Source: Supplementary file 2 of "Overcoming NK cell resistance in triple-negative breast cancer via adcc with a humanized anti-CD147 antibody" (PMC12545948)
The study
The authors work with HuM6-1B9, a humanized antibody against the surface protein CD147, and test how human natural killer (NK) cells act on breast cancer cell lines with and without it.

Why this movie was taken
It is one of three live-cell movies of caspase activity. MDA-MB-231 cells (a human triple-negative breast cancer line) were seeded in a flat-bottom 96-well plate overnight, loaded with PhenoVue 505 caspase-3/7 dye (green, reports caspase-3/7 activity, used as a sign of apoptosis), then co-cultured with primary human NK cells. The three conditions were medium alone, HuM6-1B9, or control human IgG; the file carries no label, so which one this is remains unsure. Single panel; the grey channel is not described, probably a label-free view of all cells. NK cells have no stated label of their own. Operetta CLS imaging system, 100× magnification. The paper shows stills at 0, 4 and 6 h; the frame interval is not given, and no clock or scale bar is visible.

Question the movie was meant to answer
Does caspase-3/7 signal in the cultured cells change over time with NK cells present, and if so, when and in which cells?

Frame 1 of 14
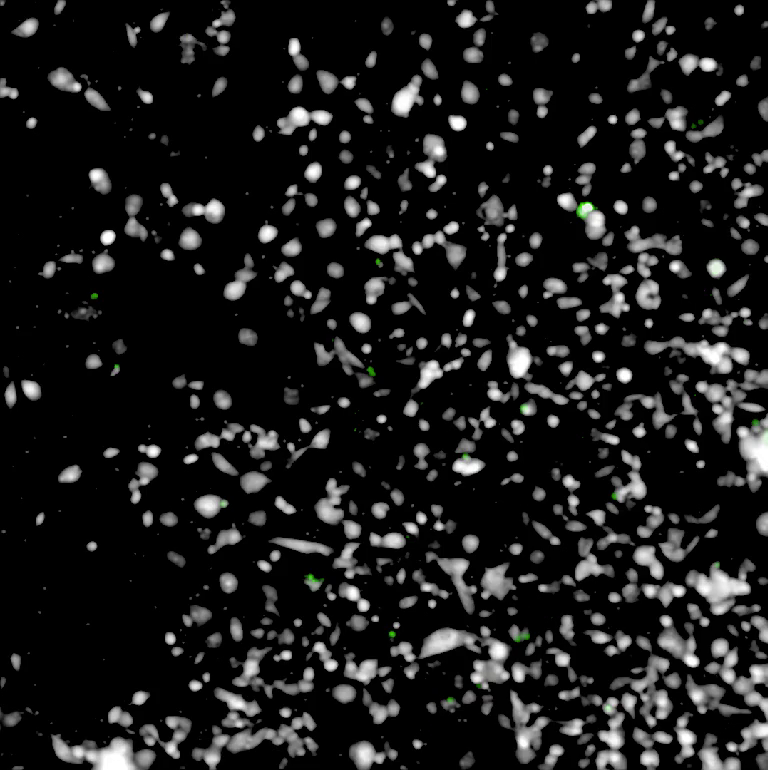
This is a killing assay that mixes human NK cells with MDA-MB-231 breast cancer cells. An NK cell that recognises a target normally forms a tight synapse with it and releases perforin and granzymes. Granzyme B activates caspase-3, directly or through mitochondria, and death-receptor ligands can converge on the same caspases. An antibody against CD147 could add a trigger if its Fc part engages CD16 on NK cells, but CD147 is also found on leukocytes, and this file's condition is unknown. Caspase-3/7 dye reports the execution step, not NK contact itself, so signal should lag behind recognition.

At the start, most cells show no detectable caspase-3/7 activity. Large, spread or spindle-shaped cells are probably the adherent cancer cells, and the many small round ones probably include NK cells, although rounded tumour cells could look similar. The two populations already lie close together, many touching or clumped, so contact is available, but touching does not prove a synapse. Caspase signal is confined to scattered small spots, often beside larger cells or on fragments, plus one strongly positive rounded cell in a small cluster. These probably represent background death from culture or handling, or dying NK cells; very early killing cannot be excluded.

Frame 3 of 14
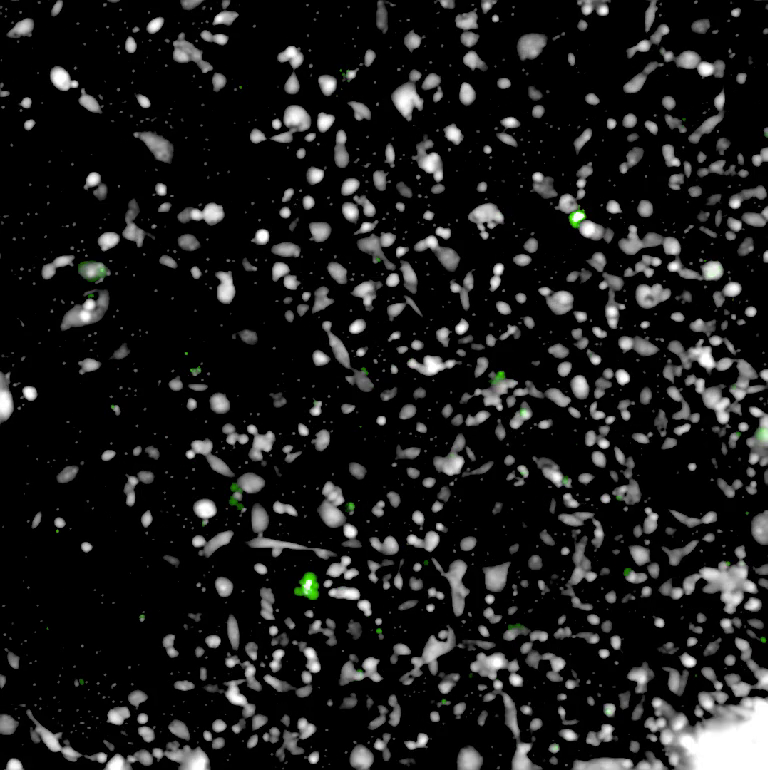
Execution caspases are now switching on in a few more cells, while most of the culture remains below detection. The clearest case is a small dim body among round cells in the lower half: its weak caspase-3/7 spots strengthen step by step into a bright, lobed cluster. That shape fits a cell blebbing into apoptotic bodies, though several small positive cells gathering together could look similar. So at least one early spot was probably a first stage of death rather than a static background.

A larger cell on the sparse side, negative at the start, gains weak, patchy signal across its body. It is a candidate tumour cell just entering execution. Beside it, a large, thinly spread cell, almost certainly a tumour cell, comes to carry two small, dense round bodies over its body, while staying essentially negative itself. These are probably NK cells sitting on a target, which would make this the clearest candidate contact so far; dense structures inside the cell, such as two nuclei, could look the same, and no granzyme delivery is visible.

New small positive clusters also appear beside other larger cells, and could be dying NK cells or fragments. The originally strong cell stays positive. Many small cells change position and partners, so contacts are being remade.

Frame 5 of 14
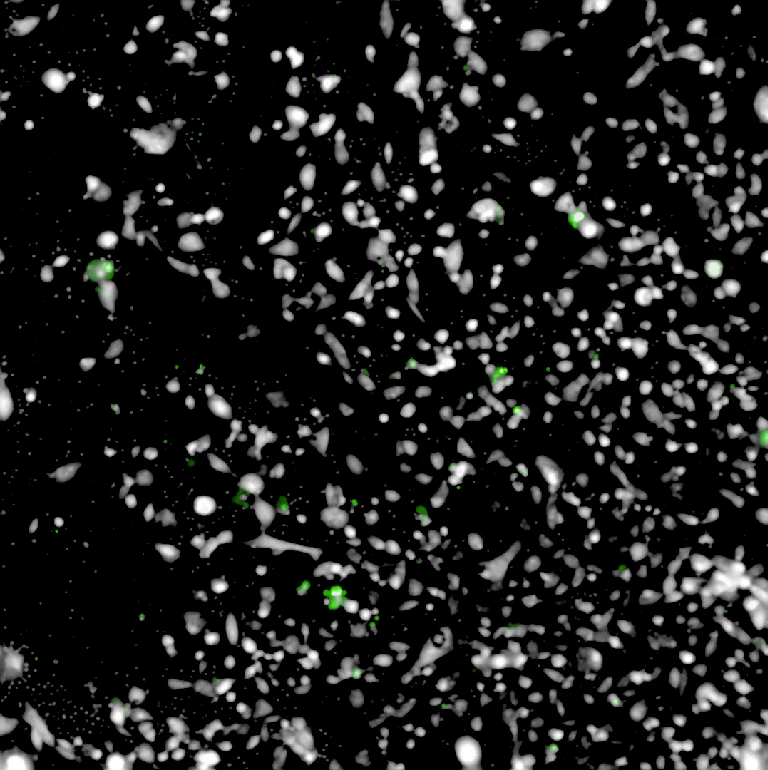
Caspase-3/7 activity builds up in cells already committed to death and appears in a few new ones, but most of the culture still shows none. The larger cell on the sparse side, only patchy before, now carries stronger signal with bright foci and looks rounder. That supports execution in a candidate tumour cell rather than flicker. Its spread neighbour still bears the two dense round bodies one frame on, then narrows to an elongated cell pressed against the dying one, and the bodies are no longer on it. If they were NK cells, they have detached or moved off; the narrowing suggests the neighbour is itself losing adhesion, with only a trace of signal.

A small spindle-shaped cell higher on the sparse side also contracts to a compact round body, still negative, so shape change without detectable caspase activity is not rare.

The bright lobed cluster lower down dims and dwindles to a small remnant, while a rounded cell next to it goes from faintly positive to strongly positive and lobed. The neighbour may have activated its own caspases, or apoptotic bodies may have shifted onto it or been taken up. The small cluster near the centre also brightens. The originally strong cell stays positive. Many large spread cells remain negative despite close small neighbours, so proximity alone has not yet led to detectable execution.

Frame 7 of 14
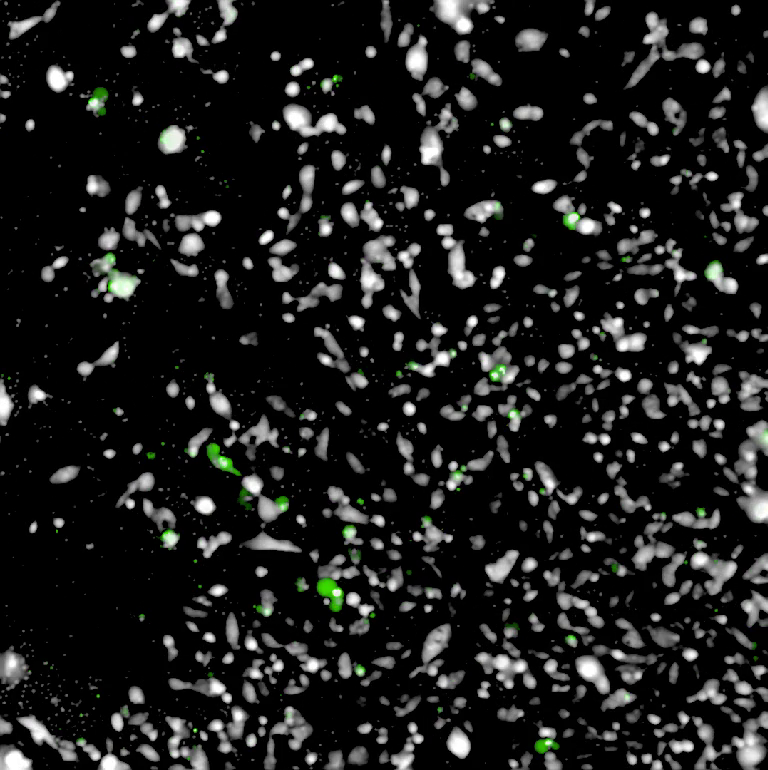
Execution caspases are now switching on in large cells that look like tumour cells, and rounding can come first. A large spread cell on the sparse side retracts into a ball with at most a trace of caspase-3/7 signal, which becomes clear one frame later. That order fits loss of adhesion early in a death programme, as HeLa cells attacked by NK cells often round up (PMC6092488), although mitotic rounding would look the same until the signal appeared.

Nearby, the cell that carried the two dense bodies and then narrowed has apparently rounded up and become weakly positive, while the first dying cell shrinks to a small remnant. By the later frame small round cells press against its flank. Probable NK contact followed by rounding and caspase activity is the sequence expected of killing, but one cell cannot prove it.

The spindle cell that had contracted to a compact body throws out two round, strongly positive balloons within one frame, which then begin to dim. The lower lobed cell swells into large round blebs too, perhaps as its membrane weakens. Another death looks abrupt: an elongated cell near the centre-left cluster, negative and linked to a round neighbour by a thin process, becomes strongly positive along its whole length in one frame. The crowded side gains mostly small positive bodies, and a large clump there loosens with little signal.

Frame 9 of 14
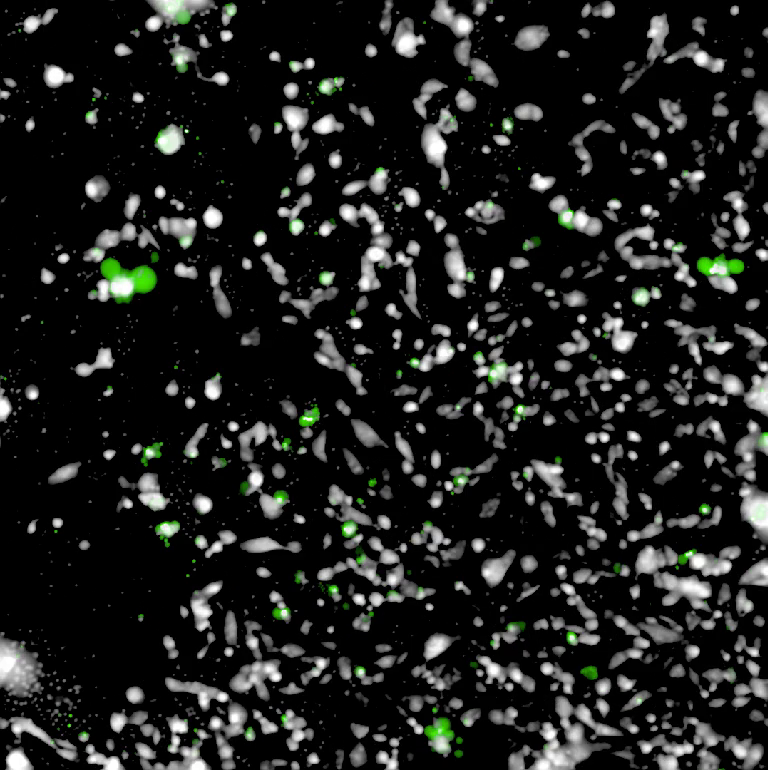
Large cells, probably tumour cells, now pass from early execution to breakdown, and the final step is fast. The rounded cell beside the small remnant on the sparse side, with small round cells still against its flank, had weak caspase-3/7 signal; it throws out big, strongly positive balloons within one frame, and they keep swelling. A weakly positive cell near the far edge of the crowded side does the same. At the bottom, a large negative cell draws out a tapered end that meets a small neighbour, and one frame later it is a compact body covered in strongly positive lobes. That neighbour could be an NK cell making contact, but the touch could equally be retraction or chance.

The balloons add little to the label-free view, so they are probably dilute and swollen. Actomyosin-driven blebbing may give way to membrane failure; MDA-MB-231 cells treated with a drug that activates caspase-3 swell with large bubbles while gasdermin E is cleaved (PMC8297466), so that route is available here. Yet the other faintly positive ball nearby stays intact, so the tempo varies.

Older positive bodies fade or disappear: the abrupt centre-left death is already reduced to a small remnant, and the earlier two-ballooned cell has lost its balloons. Counts at one moment therefore miss earlier deaths. Small positive bodies increase, but most cells remain negative, and no NK strike can be identified with certainty.

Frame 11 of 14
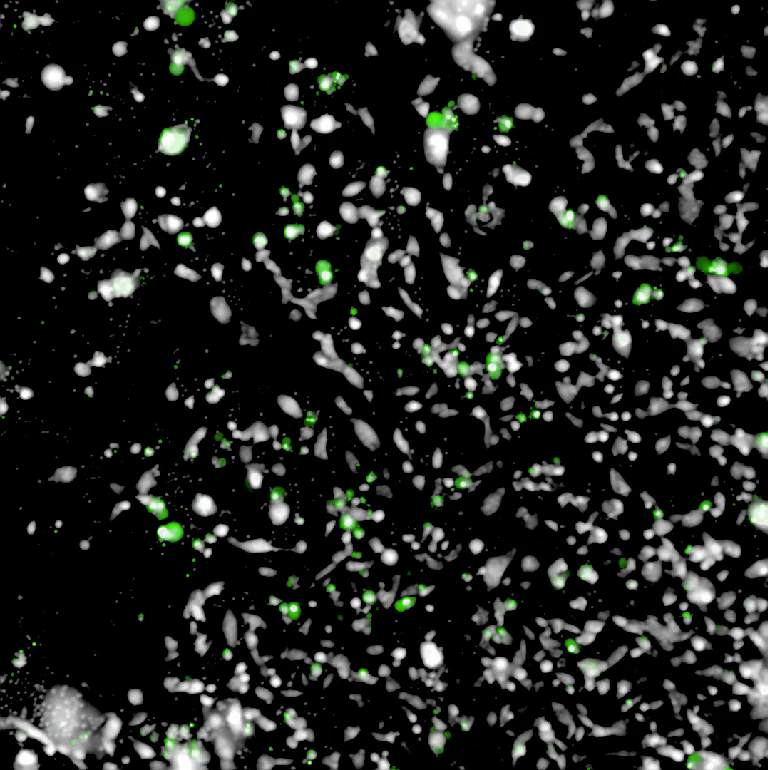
The dying cells are now losing their contents, so the caspase-3/7 signal is transient. The sparse-side balloons dim and then vanish over two frames, leaving a weakly positive body in place; the lobed cell at the bottom loses most of its signal within one frame, keeping a few dim lobes, and the far-edge balloons start fading only later. Membrane rupture with leakage of dye and soluble contents (secondary necrosis) would explain this, although detached blebs could contribute. Bleaching alone fits poorly, because the far-edge balloons hold their area and stay bright while the sparse-side ones are already dimming. The large positive area of each ballooned cell therefore marks a brief phase, not a lasting one.

New deaths replace them. A grainy, faintly positive cell against a large cell near the upper centre abruptly becomes strongly positive and balloons, while its large partner stays negative. The intact sparse-side ball strengthens slightly without ballooning, so caspase activation and ballooning can be separated in time. On the crowded side, two neighbouring rounded cells gain weak signal one after the other, perhaps early execution. Positive bodies are more widespread, but most cells remain negative, and the killer is still unidentifiable.

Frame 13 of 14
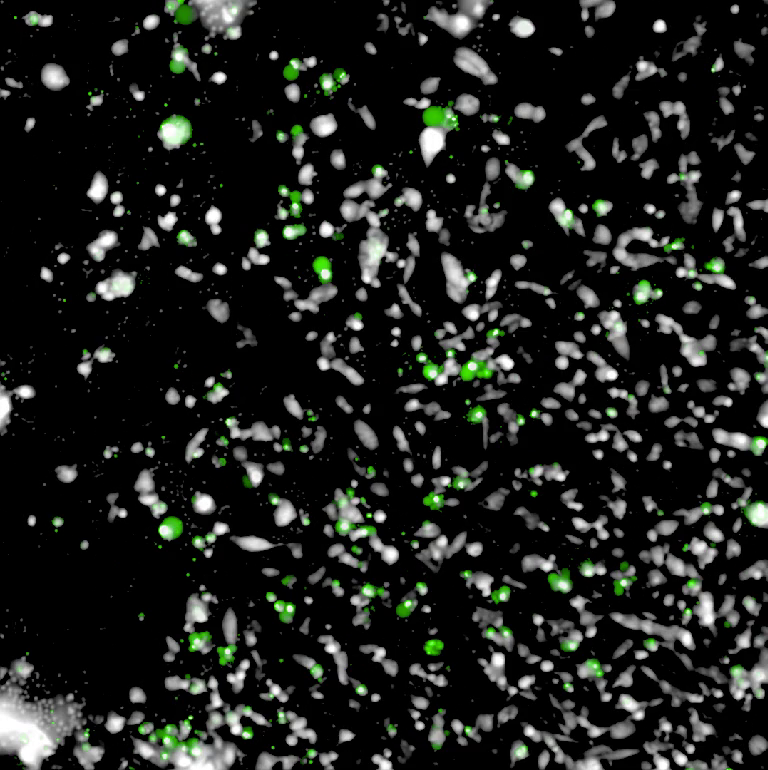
Caspase execution is now spreading through the crowded side in whole cells, where until now most positive bodies were small. Of the two neighbouring rounded cells that had just become weakly positive, one turns strongly positive and lobed while the other strengthens but stays compact. That supports true early execution, running at different speeds in adjacent cells. A pale, faintly positive cell below them contracts into a smaller, stronger body. Nearby, a compact negative cell gives way within one frame to a positive body, which is a lobed cluster by the next, probably apoptotic blebbing.

In the central cluster, a positive cell balloons, then its balloon becomes several lobes, and just below it another cell becomes strongly positive within one frame. The far-edge cell loses its balloons, leaving a compact remnant. The sparse-side ball now develops a smooth positive swelling around its core, so ballooning was delayed there, not absent. The upper-centre balloon persists, and its large partner, still negative, shortens to a teardrop, perhaps from retraction or movement.

Most cells remain negative. NK killing could drive this rise, but background death and NK-cell death cannot be excluded from these frames alone.

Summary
NK cells can kill by delivering granzymes or engaging death receptors, and both routes converge on caspase-3/7, so dye signal marks execution, after any contact. The frame interval is unknown, so times are frame numbers; the last frame repeats frame 13, and if the 13 distinct frames evenly span the paper's 0 to 6 h, each step would be about 30 min. At frame 1, most cells lacked detectable activity; only scattered small bodies and one strongly positive rounded cell showed it. By frame 3, a larger cell on the sparse side, probably a tumour cell, was weakly positive, and a spread neighbour carried two dense round bodies, perhaps NK cells. That neighbour narrowed, rounded up, became weakly positive by frame 6 and ballooned at frame 8. A spindle cell rounded at frame 5 and ballooned at frame 6, and a large spread cell rounded at frame 6 and gained clear signal at frame 7. By frame 11, some balloons had gone, consistent with membrane failure, while new deaths appeared. By frame 13, positive lobed cells and fragments were spread through the crowded side, and the rounded sparse-side cell had finally swelled. Most cells still remained negative. Contacts were remade throughout; a few preceded death, but no NK strike could be proved.

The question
Caspase-3/7 signal does increase, slowly at first and then steadily: about 20 positive bodies at frame 1, 35 at frame 5, 70 at frame 7, 100 at frame 9, 130 at frame 11 and 170 at frame 13. The positive share of the area covered by cells rises from about 0.6% to 11%. In the paper's two companion movies, judged the same way, it does not build up: one stays at 0.4 to 0.7%, and the other moves between 1.4 and 2.8%, ending below where it began. If those are the other two conditions of this experiment, as their number suggests, background death and NK cells alone explain little of the rise here. This would fit HuM6-1B9 and antibody-driven killing, but the files are unlabelled, so that assignment is a guess, and one field per condition is not a replicate. Which cells die is less certain. A few large cells that round up and then become positive are probably MDA-MB-231, but most positive bodies are small and could be NK cells or apoptotic fragments. Individual cells later lose signal, so a count at one moment misses earlier deaths, while fragments can inflate it.

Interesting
First, several positive cells balloon, and some then lose signal within a few frames. This could be secondary necrosis through gasdermin E, whose cleavage accompanies large bubbles in drug-treated MDA-MB-231 cells (PMC8297466). I am confident of the sequence, unsure of the mechanism; bleaching alone is unlikely, since other balloons stayed bright meanwhile. A membrane-impermeant DNA dye, LDH release and gasdermin E knockout would test it.

Second, rounding came before detectable or strong caspase signal in at least three sparse-side cells, yet the delay to ballooning varied: one frame in the spindle cell, two in the cell that had carried the dense bodies, and about six in the last. Loss of adhesion may precede execution, or a cell may have entered mitosis first. Confidence is moderate; a chromatin marker, an adhesion reporter and caspase inhibition would separate these.

Third, contact and death are only loosely linked. The cell with two dense bodies at frames 3 and 4 died afterwards, but positive bodies also sit against large cells that stay negative, as at the upper centre in frames 11 and 13. The latter could be NK cells dying on resistant targets, dying tumour neighbours, or debris being held. Confidence in any one reading is low; differently labelled NK and tumour cells, plus NK-free controls, would decide.

